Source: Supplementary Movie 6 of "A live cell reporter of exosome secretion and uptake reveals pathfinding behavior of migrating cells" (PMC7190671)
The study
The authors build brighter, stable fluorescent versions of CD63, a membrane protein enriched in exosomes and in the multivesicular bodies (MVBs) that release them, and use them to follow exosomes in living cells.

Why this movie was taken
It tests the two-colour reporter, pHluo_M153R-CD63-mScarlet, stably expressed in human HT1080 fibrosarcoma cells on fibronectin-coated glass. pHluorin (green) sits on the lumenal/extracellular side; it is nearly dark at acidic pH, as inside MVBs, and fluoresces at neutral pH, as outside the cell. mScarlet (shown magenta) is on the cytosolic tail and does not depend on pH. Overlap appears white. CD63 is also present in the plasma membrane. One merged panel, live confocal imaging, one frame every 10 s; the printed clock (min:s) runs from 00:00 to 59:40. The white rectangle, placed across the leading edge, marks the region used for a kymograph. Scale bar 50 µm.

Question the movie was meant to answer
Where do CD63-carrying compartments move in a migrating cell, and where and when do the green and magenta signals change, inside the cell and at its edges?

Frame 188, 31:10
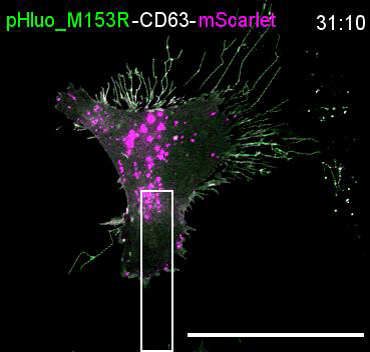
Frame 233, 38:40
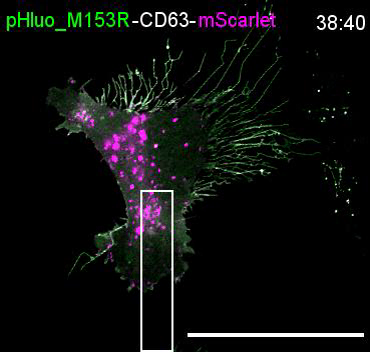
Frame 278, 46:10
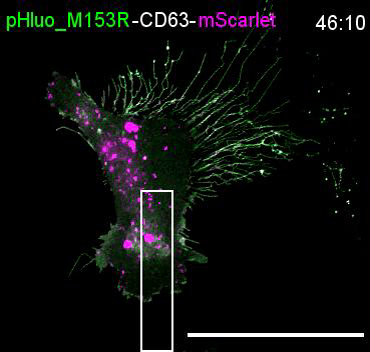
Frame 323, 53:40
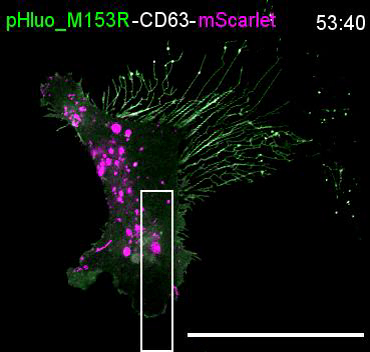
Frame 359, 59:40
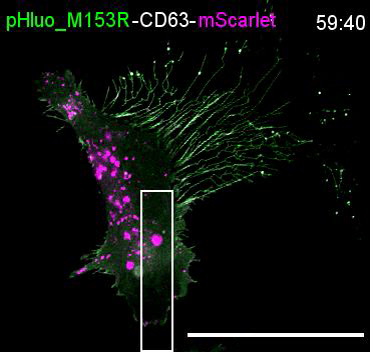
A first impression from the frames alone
A migrating cell spreads along an older CD63-bearing fibre and the fibre disappears. Seen: a lobe meets and follows the fibre from about 35:20; its outer arms are visible at 46:10 and 47:40 but gone by about 52:00; when the branch collapses by 55:40 no fibre is uncovered, while the tail fibres remain. Inference: the fibre serves as a track and is then pulled in, eaten or detached. Consumption of a membrane trail would be a route of material transfer between cells, or back to the same cell.

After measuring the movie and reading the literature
Crawling cell spreads over old fibre, erasing it
In one movie, one crawling cancer cell spreads along a fluorescent membrane fibre left on the glass; the fibre breaks piece by piece, and the third of its outer course that is later exposed is empty, while most untouched deposits nearby stay.

Untested first: whether the cell takes the fibre in, who laid it, and what removes it. The evidence is one fibre and one cell.

A branched, CD63-bearing fibre lies on the glass beside the cell's main protrusion. After drift correction it stays fixed, so it is anchored. The event is real but begins earlier than stated: thin processes link the cell to the fibre's upper end from about frame 48, let go, and link again, before a lobe reaches the stem at frames 213-217.

Until covered, the outer arm only bleaches: it keeps 0.27 of its starting contrast, untouched deposits 0.28. Covered segments first brighten, which fits cell membrane lying along the fibre (inference). They then fade in order. The stem's visible end shortens by about 3.4 µm in 30-40 s toward the branch node. The long arm is continuous at 293 and cut at 294; a stub pinned at its far end is overrun at 319-320. This does not look like intact floating off or defocus.

Gone, or hidden? At the first reader's end point most of the course was still covered. At frames 354-359, 32% of the outer-arm footprint is dark, against 0% before contact, 7.7% of brightness-matched untouched deposits and 5.2% of tail fibres. So exposed parts were removed. About 62% of the footprint is not dark, mostly under the cell, and stays unjudged. Two cruder measures did not separate fibre from controls or cell edge: a per-frame minimum (53% v 41%) and line-averaged brightness.

Eating is not shown. Magenta bodies in the branch carry far more red than the fibre had, so most came from the cell. The stem's retreat is away from the cell body, against simple reeling-in, though it might be a filopodium withdrawing along the fibre. Guidance is plausible from one case: the late branch ends near the old outer anchor.

Movie 2 shows one similar loss by eye, which a spot count did not confirm; 1 of 4 other movies. Untouched fibres there bead over hours, and in Movie 5 most deposits persist beneath cells, so removal is not general.

The source paper reports pathfinding and uptake of puncta, not this loss. PMC10431708 already shows cancer cells following and erasing fibroblast tracks by clathrin-dependent engulfment. What remains new is a 10 s view of breakage in a fibroblast-free culture. A mosaic culture with differently labelled trails, with and without AP-2 knockdown, would decide between cutting and uptake.

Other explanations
1. Bleaching, drift, defocus. Against: same fade as controls until contact, drift corrected, cut at f293-294, matched controls 7.7% dark v 32%. About 4%.
2. Floats off intact. Against: outer tip pinned to f318 and piecewise loss. Broken fragments could still leave into the medium. About 7% as main route.
3. Spontaneous beading or ageing. For: untouched fibre trees bead over 150 min in Movie 2. Against: loss here follows coverage in order; control deposits stay. About 5%.
4. Hidden by cell membrane glow. For: about 62% of the footprint is not dark at the end. Against: stem was clear under the same lobe at f225-257, exposed parts are empty. About 6% as the sole account; likelier for some segments.
5. Guidance is coincidental, an expanding lobe crossing the fibre. Not excluded with 1 fibre; about 40%.
6. Endocytosis in place versus mechanical pull-in or loss to medium: not separable here.

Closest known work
Nearest: PMC10431708 (opened). Fibroblasts leave anchored membranous tracks from retraction fibres; MDA-MB-231 cells migrate along them and clathrin-coated structures pinch and engulf pieces, so tracks progressively disappeared beneath cells, dependent on AP-2, clathrin and actin ('read and erased'). Same: overspreading and contact-dependent disappearance of a branched membrane track. What is left as new: an HT1080 culture without fibroblasts, CD63 label, and a cut and end-shortening seen at 10 s, in 1 fibre, without mechanism.
PMC7190671 (source, opened): pathfinding and uptake of puncta, not loss of a whole fibre.
PMC9091308 (opened): MCF10CA cells follow hyaluronan- and EV-rich trails; suggests cells may internalise EVs; erasure not shown in passages read.
PMC7614879 (abstract only): Ras-driven severing of a cell's own retraction fibres in mitosis.
PMC9023195 (abstract only): migrasomes taken up by neighbouring cells.

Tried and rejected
Bleaching or focus as the cause. Magenta bodies as acidified fibre: too much red, and elongated magenta bodies are seen inside the cell beside the lobe. Movie 2 spot count as a replicate: controls swing too much. Line-averaged arm brightness: contaminated by the cell edge. Per-frame-minimum darkness: 53% v 41% in controls, not discriminating, replaced by window means with brightness-matched controls. Movie 7 fibres: not overrun.

